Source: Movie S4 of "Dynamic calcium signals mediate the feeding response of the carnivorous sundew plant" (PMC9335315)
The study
The authors made transgenic Drosera spatulata sundews expressing the calcium reporter GCaMP3 and imaged leaves with fluorescent dissecting microscopes while giving them live Drosophila melanogaster flies, mechanical touch or salt solutions. Sundew leaves carry hairs called tentacles, most with a glandular tip (the head) that secretes sticky mucilage.

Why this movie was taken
It is a close view of part of a GCaMP3 leaf fed with a live fly, featuring a tentacle close to the moving fly but seemingly not in direct contact with it. A companion movie shows a tentacle stimulated by the fly. GCaMP3 is brighter when cytoplasmic calcium rises; intensity is shown in false colour, apparently blue for low through green and yellow to red for high (no colour key is given). Single panel. The printed clock (min:s) runs from 00:00 to 07:18 over 220 frames, about 2 s apart. Scale bar 200 µm. Whether the fly is visible in this field, and what 00:00 marks, are not stated.

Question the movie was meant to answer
Does the calcium signal in and around a tentacle that the fly is not touching change over time, and if so, where and how?

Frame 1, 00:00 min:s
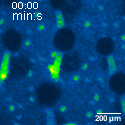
This is the surface of a Drosera leaf seen among its tentacles, each a multicellular stalk carrying a glandular head that secretes mucilage. In sundews generally, a struggling insect mechanically stimulates heads, electrical signals travel down the stalks, and the tentacles bend near their bases; prey chemicals and jasmonate signalling later sustain bending and digestion. Calcium entry or release could link these steps. GCaMP3 reports cytoplasmic calcium, so the movie tests whether a tentacle near the fly, but apparently untouched, also responds.

At 00:00 the stalks already differ. The central stalk and the one at the left edge have the strongest signal, peaking in patches toward what appear to be their bases, away from their heads, while the neighbouring stalks and the leaf blade are dimmer. This could mean raised calcium in cells near the bending zone, but a single frame cannot separate that from uneven reporter expression, thicker tissue or autofluorescence. The heads are dark discs, probably because their pigment absorbs light, so darkness there does not demonstrate low calcium. The small bright spots across the blade are probably sessile glands or other small epidermal structures. No fly is identifiable and no wave can be inferred yet; this frame serves as a starting reference, not necessarily an unstimulated baseline.

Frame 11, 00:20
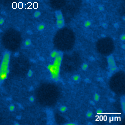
The tentacle stalks show no calcium rise in these 20 s. Instead, GCaMP3 signal drifts slightly downward. The peaks toward the bases of the central and left-edge stalks shrink and weaken gradually, and the dimmer stalks and the blade between them also fade a little, while most of the small gland-like spots hold their brightness better. No front travels along a stalk or into the blade, and the heads keep their positions, so no tentacle is visibly bending.

The fade could mean that calcium pumps and exchangers are clearing a small rise left from before the clock started, perhaps from handling or earlier fly movement. Early photobleaching, or adaptation to the excitation light, could produce the same shared decline. The steadier spots argue weakly against uniform bleaching, but the change is too small to decide. The stalk bases still outshine their neighbours, so much of that pattern is probably a stable difference in reporter level, tissue thickness or resting calcium.

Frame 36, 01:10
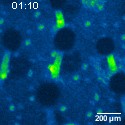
Two previously dim tentacles, at the upper centre and on the right, now raise cytoplasmic calcium, and blade cells around their bases join almost at once. The GCaMP3 rise starts at about 00:40 and builds over the next half minute. At the right tentacle, the stalk base and blade cells within some 60 µm of it begin within a few seconds of each other; the end of the stalk near the head lags, and blade activity spreads as a patchy network by 01:10. A fainter patch beside the upper stalk's base begins within about 10 s of that stalk. Another patch of blade cells lights up at the upper right edge, with no responding stalk in view. The central stalk's base only starts to rise, slightly, from about 01:00, and the left-edge stalk keeps fading. The small glands and heads hold nearly steady, so this is not a change in illumination or focus.

This order does not show activation passing from head to leaf. Contact normally starts action potentials just below the head, and they run to the base (PMC10181276), whereas the right tentacle's calcium begins around its base. Near-synchronous onset at separated sites hints at a shared trigger or several stimulated sites, but the fly is not identifiable, so contact cannot be judged. No tentacle visibly bends. Starting brightness did not predict which stalks responded first, supporting the idea that it was largely a stable difference.

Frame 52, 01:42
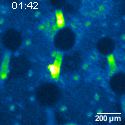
Calcium activity is now moving outward through the leaf blade while earlier-responding cells recover. The upper stalk reaches its highest signal so far, and from about 01:15 blade cells around its base join in on both sides of the neighbouring head, reaching roughly 150 µm out by 01:42. Around the right tentacle, the inner blade patches fade as cells farther out light up. That stalk peaks first at its base and some 20 s later near its head, so it now dims more toward its base. The upper-right blade patch also widens and weakens as an expanding ring.

The central tentacle now responds too, late and mostly near its base, with little spread into the blade so far; its near-head end begins to rise only at about 01:30. The left-edge stalk still does not rise.

A spread of only a few µm per second, with recovery behind it, suggests cell-to-cell relay or a diffusing signal in the blade rather than direct readout of a fast action potential. Pumps and exchangers probably restore calcium afterwards. The base-first order in the right and central stalks suggests a signal travelling headward. The central stalk's delay could reflect a signal arriving from its neighbours or its own stimulus; no wave is seen reaching it, and no tentacle visibly bends.

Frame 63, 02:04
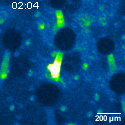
The central tentacle is now the strongest responder, while the tentacles that responded earlier recover. Its basal calcium signal climbs steadily until GCaMP3 saturates more of the display, and the bright zone extends up the stalk toward the head. Measured against its own starting level, the stalk near the head rises some 10 to 20 s after the base, so a headward-moving signal explains this better than a uniform rise on a brighter base. Blade cells beside its base are just starting to respond. The upper stalk falls from its peak and the right stalk keeps dimming; the left-edge stalk remains unresponsive. An apparent stalk at the lower right edge begins to rise from about 01:52, while the right tentacle's blade front is moving toward it.

In the blade, activity from the upper tentacle's base, the upper-right patch and the right tentacle runs together into one network as cells behind recover. Where fronts meet, none is seen crossing into cells the other has just activated, as expected if those cells are briefly unresponsive. This still fits a slow signal of a few µm per second.

Two small gland-like structures, left of the upper stalk and between the central and right stalks, brighten after the blade cells around them, so these structures are not all passive as they earlier seemed. They may be slower or later targets of the spreading signal. No tentacle visibly bends.

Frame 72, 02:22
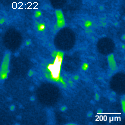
Calcium activity is passing from blade cells to small gland-like structures while the central tentacle keeps building. Around the upper stalk and the upper-right patch the blade network fades, yet three of these structures stand out more: the one left of the upper stalk reaches display saturation, a neighbour above it rises, and one emerges as a discrete spot from the fading upper-right patch. The one between the central and right stalks also climbs. Similar structures farther from past blade activity stay steady, supporting slower, local targets of the blade signal. Later calcium entry or slower clearance could explain the lag.

In the central stalk, the saturated zone extends a little farther toward its head, so any further rise at its base is hidden. Blade cells beside that base are now clearly recruited, in a patchy front advancing again at a few µm per second. The stalk at the lower right edge climbs along its visible length, its upper end slightly behind. The upper and right stalks continue recovering; the left-edge stalk stays unresponsive, and no tentacle visibly bends.

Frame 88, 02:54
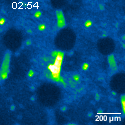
The central tentacle passes its peak and starts clearing calcium while the blade signal spreading from its base keeps travelling. The stalk leaves display saturation from about 02:32, first at its lowest end, while the part near the head goes on rising until about 02:45; a patch on its flank near the base stays high longest. Most of that unevenness fits a pulse that started at the base and moved headward, with the flank patch adding a slower or larger local load. Blade cells beyond its base continue to be recruited, out to roughly 250 µm at about 4 to 5 µm per second, even as the stalk declines. This fits a relay that no longer needs a rising source, although a diffusing pulse could do the same.

More gland-like structures respond: those on either side of the central base rise, the left one fairly abruptly near 02:44, and others brighten at the upper left edge and upper right. The left one rises with only faint blade activity visible nearby, so a strong blade signal is not a prerequisite. The first to saturate is easing. The lower-right stalk nears its peak; the left-edge stalk shows no clear response, and no tentacle visibly bends.

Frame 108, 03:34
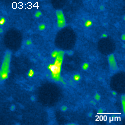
The central tentacle's blade response is weakening and slowing as it travels, while gland-like structures carry on responding in its wake. Blade cells beyond its base lose their networked signal, and the outward activity thins into faint patches. The last reaches about 340 µm from the base by 03:34, beside a distant gland-like structure that brightens at about the same time. Its pace has dropped to about 2.5 to 3 µm per second, from 4 to 5 closer in. Slowing with distance is what a diffusing messenger would give, and touch and wound calcium waves in Arabidopsis slow in this way (PMC9586480); a failing relay could also do it. Cells close to the base clear more slowly, perhaps after a larger load.

The structure just right of the base peaks near 03:10 and the left one near 03:22, and both then nearly hold. Faint streaks of blade signal below the left one belong to a weaker front moving toward the left-edge tentacle; by 03:34 it lies beside that stalk, roughly 60 to 80 µm from its base. The left-edge base itself has begun a slow rise since about 03:15, so the two roughly coincide and neither clearly leads. The earlier upper-left responders are recovering. The central stalk and its flank patch keep dimming, and the lower-right stalk now declines too. No tentacle visibly bends.

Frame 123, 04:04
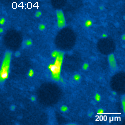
The left-edge tentacle, unresponsive for about three minutes, now strongly raises its cytoplasmic calcium. GCaMP3 signal climbs from the base, which reaches display saturation by about 04:00, while the rest of the stalk follows toward the head; measured against its own starting level, the near-head part begins roughly 30 s after the base. As in the central stalk, this points to headward spread. Blade cells beyond its base have not clearly joined. The steep part of the stalk's rise comes as the faint blade front from the central tentacle's side arrives, so that front could have triggered or boosted it; because a slow basal rise had already begun, an electrical signal or a separate stimulus remains possible.

Elsewhere the strong blade network has gone, but the faint front continues as a thin arc past the lower central head, and another passes below the central tentacle. Gland-like structures there and near the lower-right stalk keep brightening, and one emerges beside the left-edge head. Those flanking the central base now decline. This staggered succession supports late, local calcium responses outlasting the blade signal. The central stalk clears slowly, its flank patch still high. No tentacle visibly bends.

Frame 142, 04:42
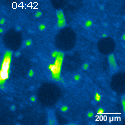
The left-edge tentacle is now the main calcium source and has begun passing activity into the leaf. Its display-saturated zone expands from the base through most of the stalk, with the part nearest the head rising last. Blade cells just beyond the base join faintly from about 04:20 and more clearly by 04:42, about a minute after the stalk's onset. This stalk-first order repeats that of the central tentacle, supporting export from stalk to blade, perhaps once enough basal cells are loaded.

The dim stalk below the lower central head also starts to brighten from about 04:15, first at its lower, presumably basal, end at the frame edge. The faint blade front from the left-hand side nears it at about the same time, so a blade-borne trigger is plausible, though its base lies out of view and coincidence cannot be excluded.

Near the lower-right stalk, one gland-like structure climbs sharply from about 04:24 and another intensifies, shortly after a faint blade front passed; earlier responders fade. The central stalk's flank patch clears only very slowly. No tentacle visibly bends.

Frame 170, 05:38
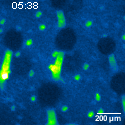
The left-edge tentacle finishes exporting its response and clears calcium while the stalk below the lower central head takes over as the rising source. The left-edge stalk's display-saturated zone is longest near 04:50, its near-head part peaks some 15 s later, and the zone then retreats until only a basal patch remains at 05:38. Clearance therefore finishes last near the base, the reverse of the central stalk's lowest end; larger loads or slower pumping in those cells could explain it, though saturation hides the true basal peak. Blade cells beyond the base form a thin, streaky network reaching about 140 µm by roughly 05:00, then fade near the base while a faint edge moves on more slowly.

The lower stalk climbs base-first: its end at the frame edge peaks near 05:30, while the part nearer the head is still rising at 05:38. With its base out of view, a blade front, electrical input or its own stimulus all remain possible.

Two bright gland-like structures near the lower-right stalk recover while their neighbour strengthens. Two beside the left-edge head, which had levelled off, brighten again after the left-edge response, so a gland can respond twice. The central flank patch has lost about a third of its rise. No tentacle visibly bends.

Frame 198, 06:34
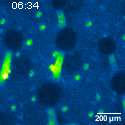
The leaf is mostly recovering now, with one last weak blade response still finishing. Faint streaks of blade calcium from the left-edge tentacle reach about 200 µm beyond its base by 05:56, slowed to about 1.5 µm per second, then fade by about 06:16. The gland-like structure beside them brightens steadily through 06:34, after the blade cells have quietened. This repeats the blade-then-gland lag and suggests that even a weak passing signal can set off a longer local calcium response. The two structures beside the left-edge head reach their second peak near 06:00 and then fade.

The lower stalk dims from about 05:40 at the frame edge, while its part near the head rises until about 06:10, a last headward pulse. There is no visible spread into the blade, although its base lies outside the field. The lower-right gland-like structures also clear.

The left-edge basal patch shrinks slowly, while the central stalk and its flank patch fade only slightly. All stay above their levels just before responding, so slow clearance contributes; both regions also stood out at 00:00, so part of the signal is probably resting calcium or uneven reporter. No tentacle visibly bends.

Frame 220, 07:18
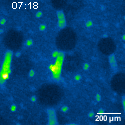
Calcium recovery dominates this last interval, and no new stalk or blade response begins. The gland-like structure beyond the left-edge tentacle's base is the exception. It brightens fast until about 06:52 and then more slowly to the last frame, while the blade cells around it stay quiet. Its rise thus long outlasts the passing blade signal, probably through continued local calcium entry or slow clearance. The left-edge stalk loses a little more signal, its basal patch still strongest, and the lower stalk and the left-hand lower-right gland-like structure also dim. The central stalk and its flank patch hardly change. They end close to their brightness at 00:00, which again points to a partly stable difference, whereas the left-edge stalk keeps a good part of its rise and has not fully cleared.

Over the movie, separate tentacles rose in turn, mostly base first, several were followed by slow, fading blade spread, and gland-like structures often responded last. Calcium can therefore change well away from visible prey, but the fly is not identifiable, so contact-free triggering remains unproven. The heads moved only with the leaf as a whole, so calcium rises of this size did not produce obvious movement within seven minutes.

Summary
Sundew tentacles carry information between their glandular heads and the leaf, and calcium is probably one of the links. Here GCaMP3 reports calcium rises in individual stalks, one after another, each followed by full or partial recovery. The upper and right stalks rose from about 00:40. The central stalk began near 01:00 at its base and peaked around 02:20 to 02:45. The lower-right stalk rose from about 01:52, the left-edge stalk from about 03:15 (peak near 04:50), and the lower stalk from about 04:15 (peak near 05:35). The right, central, left-edge and lower stalks rose near the base first and later toward the head. Blade cells around four bases joined, at the right stalk almost simultaneously and at the central and left-edge stalks later. Blade fronts moved at about 1.5 to 5 µm per second, slowed and faded with distance, and reached about 340 µm from the central base. Small gland-like structures often brightened after the neighbouring blade cells and stayed high longer. Pumps and exchangers probably restored calcium; by 07:18 the blade and the early stalks had recovered, while the left-edge and lower stalks kept some 40% of their visible rise. Strong signal at the central and left-edge bases was partly present from the start. No tentacle visibly bent.

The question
Partly answered. Calcium clearly changes in tentacles and the blade with no identifiable fly in the field. The central stalk, a likely candidate for the featured tentacle, starts with a basal peak (00:00), intensifies there (01:42), fills most of its length headward while blade cells beyond its base respond (02:54), and then declines (04:42, 07:18). The left-edge stalk repeats this later, with 04:42 showing it near its maximum. In the companion movie of a tentacle stimulated by the fly, the stalk's rise runs the other way, from near the head to the base, over about two minutes. The base-first order here therefore fits activation from the leaf side rather than from a touched head, but one comparison does not prove it. Neither the fly nor any contact with the heads can be seen, and the pigmented heads may hide their own calcium. The trigger, whether electrical, chemical or mechanical, stays open.

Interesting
1. Gland-like structures respond late and for longer, one still brightening at 07:18 and two responding twice. They may be secretory targets of the blade signal. I am fairly sure of the lag for several, but unsure of their identity or function. Test: confirm them anatomically, then block blade calcium entry and measure their calcium and secretion.

2. Blade fronts both weaken and slow, from 4 to 5 µm per second to below 3 beyond the central base. Calcium waves in Arabidopsis slow similarly and are attributed to diffusing amino acids that open a glutamate-receptor-like channel (PMC9586480), but a failing relay is possible. I am moderately sure of the slowing and unsure of the mechanism. Test: touch single heads, track fronts at higher resolution, and compare calcium-channel, glutamate-receptor and plasmodesmal inhibition.

3. Stalks fire minutes apart, and faint blade fronts reach the neighbourhood of the left-edge and lower stalks at about the time these rise, whereas none is seen reaching the central stalk. Blade waves may recruit some tentacles from their bases. The staggering and base-first order are clear; the causal link is a guess, and bending toward the viewer could be missed. Test: interrupt the blade between two tentacles and see whether the second still rises, while filming from the side and recording stalk potentials.

